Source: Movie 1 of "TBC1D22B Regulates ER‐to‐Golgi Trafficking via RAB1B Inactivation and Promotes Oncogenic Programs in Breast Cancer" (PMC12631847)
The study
The authors ask what TBC1D22B, a Golgi-localised protein that can switch off RAB GTPases, does in human breast cancer cells. One approach is the RUSH assay, in which a fluorescent cargo is held in the endoplasmic reticulum (ER) by a streptavidin-KDEL hook until added biotin frees it, so that its movement can be followed from a common start.

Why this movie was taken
It is the control (CTR) for two companion movies of cells that also express mCherry-TBC1D22B or its GAP-inactive RQ mutant. Live BT549 cells here were transfected with the RUSH construct alone (Str-KDEL_SBP-EGFP-GPI). The single greyscale channel is the GFP-GPI cargo; no Golgi or other organelle marker is shown. Spinning-disk microscope, 60x objective. Time 0 is biotin addition (80 µM). The printed clock runs from -00:03 to 01:25, read as hours:minutes, over 88 frames, so about 1 min per frame. No scale bar is visible in the frames supplied.

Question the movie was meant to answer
Where is the GFP-GPI cargo before biotin, and how does its distribution change over time afterwards in control cells?

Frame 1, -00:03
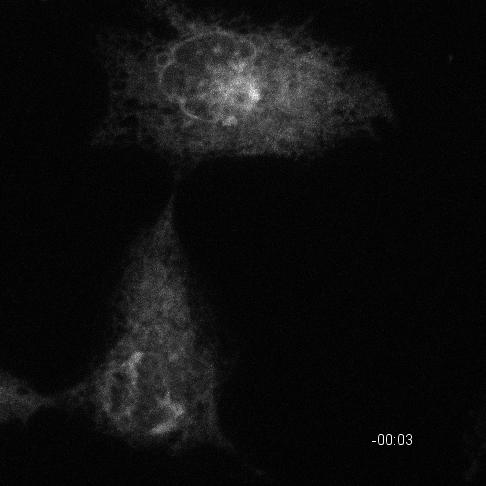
These BT549 breast cancer cells are holding a secretory cargo, GFP-GPI, at the start of its route. A GPI-anchored protein gets its lipid anchor in the ER, leaves in COPII carriers, crosses the Golgi and travels in post-Golgi carriers to the outer leaflet of the plasma membrane. RAB GTPases help direct these steps, which is why a Golgi RabGAP such as TBC1D22B could matter. Here streptavidin-KDEL stays in the ER and grips the cargo's streptavidin-binding peptide. Biotin will compete for streptavidin and free the cargo almost synchronously, giving the control timing of transport.

Three minutes before biotin, the hook is mostly holding. GFP-GPI fills a fine meshwork reaching into the thin cell extensions and rims the nuclei, as expected for ER continuous with the nuclear envelope, and no sharp cell-surface outline stands out. Retention may not be perfect: the upper cell has a brighter patch beside and partly over its nucleus, and the lower cell has short bright strips around its nucleus. These could be dense or folded ER and nuclear envelope, or a little cargo that has already leaked to the Golgi; without a Golgi marker this frame cannot decide. They are the baseline against which any later juxtanuclear build-up must be judged.

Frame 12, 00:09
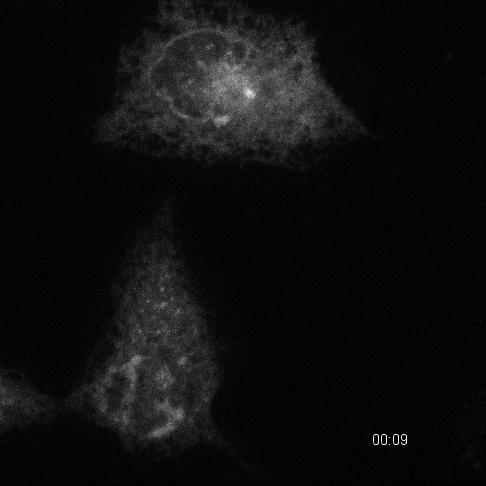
The lower cell has probably begun loading freed GFP-GPI into its early secretory pathway. Small bright puncta are now scattered between its nucleus and its tapering tip, over an ER haze that is still strong, and a first faint patch appears among its perinuclear strips, perhaps the Golgi receiving its first cargo. The puncta are barely hinted at by 00:07 and clear at 00:09. That lag fits biotin having to enter the ER and displace the hook before cargo receptors and COPII coats can concentrate the cargo. The puncta are most likely ER exit sites or ER-to-Golgi intermediates, though without a marker, and with possible focus drift, this is an inference.

The upper cell has not visibly followed: its cargo still fills the ER and nuclear rim, and its juxtanuclear spot, present before biotin, is more compact but not clearly gaining cargo. Release therefore looks uneven between cells. The lower cell's perinuclear strips also persist, so their identity stays open. Both cells change shape, the upper pulling in one side and the lower drawing its tip back from it, probably by ordinary motility. No cell-surface signal is evident.

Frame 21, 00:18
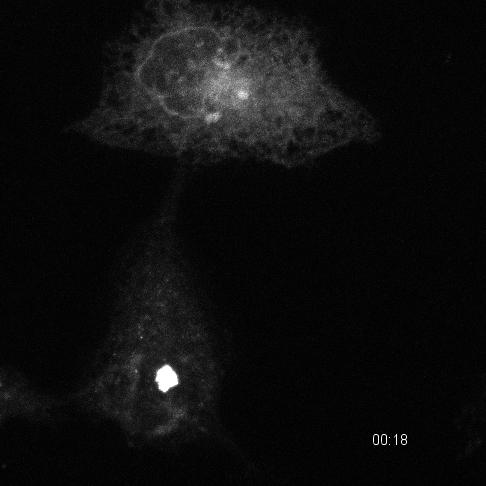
The lower cell has moved much of its GFP-GPI from the ER into one compact body among its perinuclear strips, almost certainly the Golgi given its position and timing, though no marker confirms it. Filling is abrupt: a faint patch at 00:09 is distinct at 00:10 and saturated by 00:12, so later gain there cannot be read. The ER haze and peripheral puncta instead show export continuing, fading through 00:18. Photobleaching is an unlikely main cause, since the upper cell keeps its signal under the same illumination. This fits the puncta being ER exit sites or intermediates, with carriers probably drawn inward along microtubules by dynein.

The perinuclear strips dim with the ER, which favours folded ER or nuclear envelope over leaked Golgi cargo. The neighbour at the lower left, only partly in view, loses its ER signal over the same minutes, so it too has probably released its cargo. The upper cell is the exception: it still holds cargo in its ER and nuclear rim, perhaps because biotin has not yet filled its streptavidin, or because its hook or cargo is abnormal. The lower cell's tip extends again and regains contact with the upper cell by about 00:13. No cell-surface signal is evident.

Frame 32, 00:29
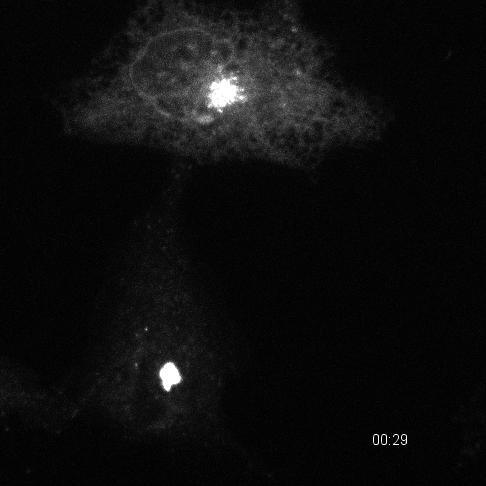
The upper cell has now released its GFP-GPI and is loading its Golgi, about 17 minutes after the lower cell. Its cargo stays in the ER through 00:25, appears as a granular juxtanuclear cluster by 00:27 and saturates there by 00:29, while much ER signal remains. The upper cell was thus late, not blocked. A long lag followed by a fast switch could mean that biotin must first fill a larger pool of streptavidin, or that it entered this cell slowly; with this same construct in HeLa cells, slow biotin uptake made the timing of release vary widely between cells (PMC12708715). Neither hook level nor uptake is shown here. The cluster's ragged edge probably reflects separate Golgi elements and arriving carriers. The bright spot present before biotin stays as a knob at the cluster's edge, and the bright strip below the nucleus stays outside it, favouring ER or nuclear envelope for the strip.

The lower cell's ER haze and strips fade further while its Golgi stays saturated. By 00:29, faint puncta dot its extension. With the ER so depleted, they may be early post-Golgi carriers, but their direction is unresolved and neither cell shows a surface outline.

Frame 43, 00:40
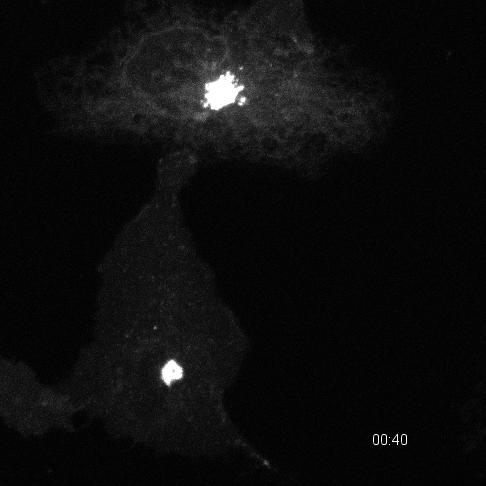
The lower cell is now delivering GFP-GPI to its plasma membrane. A faint, even signal with a sharp edge begins to define its margin around 00:31, is clear by 00:34-00:36 and strengthens to 00:40, reaching the rounded tip against the upper cell and the thin trailing process. Refilled ER would look reticulate, so a smooth sheet favours cargo spread by lateral diffusion in the membrane after carriers fuse. Focus drift could sharpen the edge but would not easily explain the steady gain. This supports reading the earlier puncta as post-Golgi carriers. The surface appears about 20 minutes after the Golgi saturated. By 00:40 the Golgi shows a dimmer centre, a first hint that export exceeds supply. Two neighbours gain a similar sheet over the same minutes: the one at the lower left, and another whose lamella overlaps the far side of the upper cell. The lower cell's timing is therefore shared, and the upper cell is the late one.

The upper cell is still at the ER-to-Golgi step: its reticulum, nuclear rim and strip dim while its Golgi becomes denser, with rounded elements at its edge, perhaps swollen cisternae or carriers. It has no clear surface outline of its own, since the straight edge over its far side belongs to the overlapping neighbour, in keeping with its late release.

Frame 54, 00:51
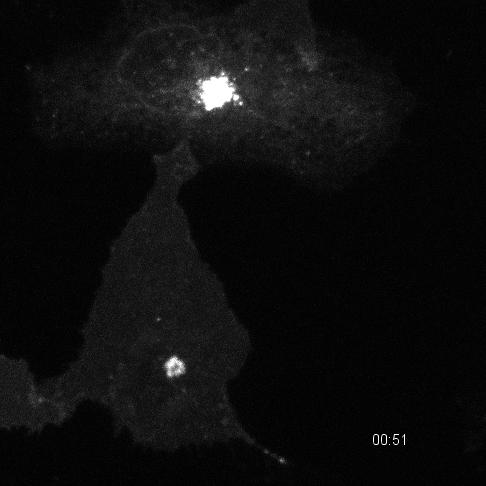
The lower cell is now emptying its Golgi faster than its nearly spent ER can refill it. Its Golgi falls out of saturation from about 00:42 and by 00:51 is a dimmer, lobed ring, while the plasma-membrane sheet becomes smoother and slightly brighter. Loss from the Golgi with gain at the surface points to net export rather than bleaching. The dim centre noted at 00:40 has thus become clear; the ring could be curved cisternae or cargo gathered at their rims, but the optics cannot say. Few cytoplasmic puncta remain, so carrier traffic has probably slowed.

The upper cell is finishing ER exit: its nuclear rim and meshwork fade and the strip below its nucleus nearly disappears, while its Golgi stays saturated. From about 00:47 small puncta appear toward its periphery, perhaps its first post-Golgi carriers. If so, they follow Golgi saturation by roughly 20 minutes, close to the lower cell's interval, suggesting late release rather than slow Golgi transit. Its surface delivery remains uncertain, with only a diffuse margin.

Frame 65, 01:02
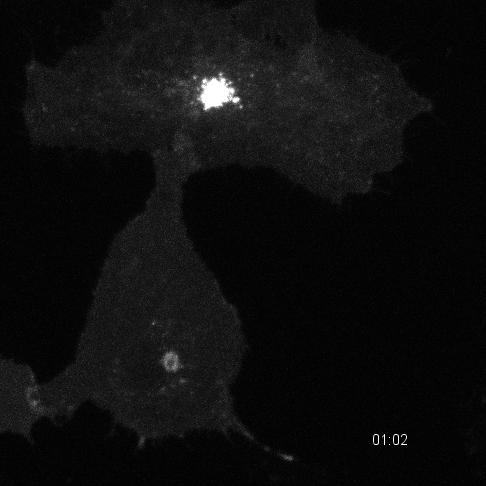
The upper cell is now delivering GFP-GPI to its plasma membrane. Scattered puncta reach its periphery from about 00:53, and its diffuse margin becomes a sharp edge by 00:56-00:58. By 01:02 a smooth sheet extends into its pointed corners and fine marginal spikes. This supports reading the earlier puncta as post-Golgi carriers that fuse and let cargo spread in the membrane. Its nuclear rim fades out meanwhile, so the ER is nearly spent; a focus shift toward the cell's base could add to both changes. Its peripheral signal first rose at about 00:48-00:50, roughly 20 minutes after the Golgi saturated and much the same interval as in the lower cell, so late release explains nearly all of its delay. Its Golgi remains saturated, but the saturated area is about a fifth smaller than at its peak near 00:42. Net loss may therefore have begun, although a compacting Golgi or the focus shift could do the same.

The lower cell's Golgi keeps draining, to a thin, faint ring, while its surface sheet hardly changes, as expected if little cargo remains to deliver. A few puncta now lie around that ring: late carriers, Golgi remnants or endosomes with internalised GFP-GPI, which this channel cannot separate.

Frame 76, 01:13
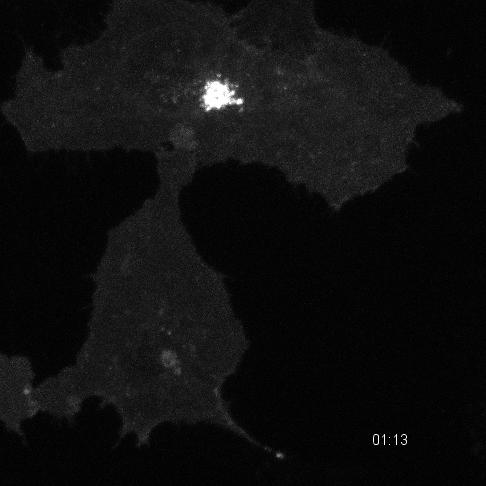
The upper cell's Golgi is probably now in net export, since its ER has little GFP-GPI left to send. Its saturated area, already shrinking at 01:02, is nearly two-fifths below its peak by 01:13; small dimmer gaps open by 01:11-01:13 and it resolves into bright, rounded elements. Puncta continue to dot the cytoplasm, and the surface sheet becomes more even and slightly brighter, consistent with continued carrier fusion. Its Golgi stayed free of such gaps for roughly 40 minutes against 30 in the lower cell. A larger cargo load could explain this, so it need not mean slower export, but saturation hides the amounts. The cell also spreads at both pointed ends, and the sheet follows, as membrane-anchored cargo should.

The lower cell is near the end of its secretory wave: its Golgi ring loses its clear centre and shrinks to a faint, lobed patch, while its surface signal holds steady. Its rounded tip looks brighter where it meets the upper cell, probably because two labelled membranes overlap there. The few puncta near its Golgi remain unidentified.

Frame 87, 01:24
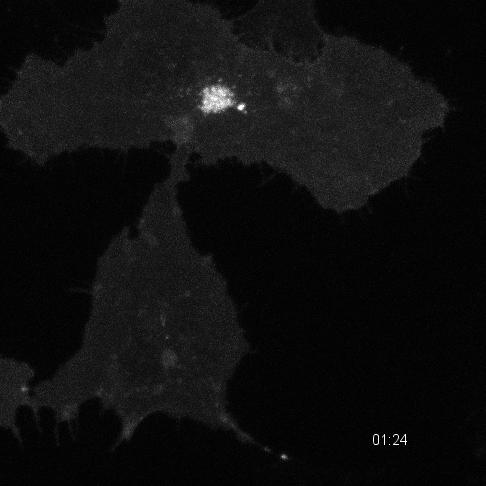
The upper cell is now clearly in net Golgi export, as suspected at 01:13. Its Golgi falls broadly out of saturation between about 01:18 and 01:22, and by 01:24 is a dimmer, grainy cluster of separate elements, as expected when carriers remove GFP-GPI that the ER no longer replaces. Bleaching alone is unlikely, because the surface sheets dim little under the same light. The upper sheet barely brightens, probably because exported cargo spreads over a large membrane. One compact body beside the Golgi stays bright. It lies at the Golgi's edge where the bright spot stood before biotin and can be followed back to it, so cargo taken in from the surface need not explain it; a pre-existing structure that empties slowly or not at all fits better.

The lower cell's Golgi fades to a small trace, so its wave is nearly complete, while the upper cell still holds much cargo. The controls thus share the ER-Golgi-surface route but not its timing. Meanwhile the lower cell's bridge to the upper cell narrows and its contact with the lower-left neighbour thins into gaps and fine retraction fibres, probably through retraction or tension, and the upper cell's pointed ends broaden into rounded edges.

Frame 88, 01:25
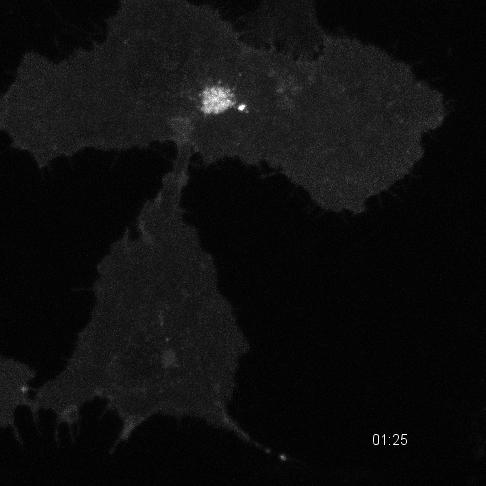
GFP-GPI shows no new transport step in this last minute. The upper cell's Golgi remains a bright, grainy cluster with its compact neighbour, the lower cell keeps only a faint Golgi trace, and both surface sheets hold steady. One minute is short for a Golgi that takes tens of minutes to empty, so this does not mean export has stopped.

The lower cell's shape changes more: its bridge becomes ragged, with slightly brighter strips along its edges, probably membrane folding as the bridge retracts or is pulled. Its tip still overlaps the upper cell, so contact persists.

The control movie therefore ends with cargo mainly at the surface in the lower cell, but split between Golgi and surface in the upper. Comparison with TBC1D22B-expressing cells should time each step from that cell's own release, not only from biotin addition.

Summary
In these control BT549 cells, streptavidin-KDEL holds GFP-GPI in the ER until biotin competes it off. The cargo then follows the secretory route, presumably in COPII carriers to the Golgi and post-Golgi carriers to the plasma membrane. At -00:03 it fills the ER meshwork and nuclear rims. The lower cell forms probable exit-site or intermediate puncta by 00:09 and saturates its presumed Golgi by 00:12. Its smooth surface sheet begins around 00:31 and is clear by 00:34-00:36. From about 00:42 its Golgi visibly drains, leaving a trace by 01:25. Two partly visible neighbours gain surface signal at about the same time as the lower cell. The upper cell retains cargo in its ER until about 00:25, saturates its Golgi by 00:29, gains peripheral signal from about 00:48-00:50 and shows a sharp surface edge by 00:56-00:58. Its Golgi drains visibly from 01:11-01:22, after its saturated area had begun to shrink by 01:02. Surface signal first rises roughly 20 minutes after Golgi saturation in both, so late release explains nearly all of the upper cell's delay. Puncta probably include carriers, but their fusion was not seen directly.

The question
Before biotin, GFP-GPI is mainly in the ER (-00:03), although brighter perinuclear patches leave slight Golgi leakage possible. Afterwards it moves to a juxtanuclear Golgi-like compartment (lower cell 00:18, both by 00:29), then to the plasma membrane (lower cell 00:51, both by 01:13). At 01:25 it is mostly at the surface in the lower cell and split between Golgi and surface in the upper. The movie clearly answers the sequence but only partly the timing: two well-seen cells differ by about 17 minutes, saturation hides peak Golgi load, and no marker confirms compartments. In the companion movies the Golgi fills at about 00:25 in the RQ cell, within this control spread, and at about 01:00 in the TBC1D22B cell, later than both controls. With one main cell in each, that fits delayed ER-to-Golgi transport but cannot exclude late release.

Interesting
1. The cells release cargo at different times: at 00:18 one Golgi is saturated while its neighbour's ER is still loaded. Slower biotin entry, a larger streptavidin pool or slower ER export could explain this. With the same construct in HeLa cells, variable timing was traced to poor biotin uptake, and membrane-permeant biotin methyl ester made release prompt and uniform (PMC12708715). The difference here is certain, its cause a guess. Repeat with biotin methyl ester and measure hook and cargo levels per cell.

2. A compact body beside the upper cell's Golgi stays bright as the Golgi dims (01:25). It can be followed back to the juxtanuclear spot present before biotin (-00:03), through the Golgi's filling at 00:27-00:35 when it sits at the cluster's edge. It therefore predates any surface cargo in this cell, and could be a Golgi element or endosome-lysosome holding leaked cargo, or a dense body that biotin does not empty. Its persistence is clear, its identity unknown. Image it with ER, Golgi and lysosome markers before and after biotin.

3. The lower cell's thin trailing process carries bright beads at and near its tip (00:51, 01:13, 01:25). They could be membrane swellings, stalled carriers or migrasome-like structures on a retraction fibre. I am confident of the beads, not their nature. Test with a general membrane dye, TSPAN4 and electron microscopy.

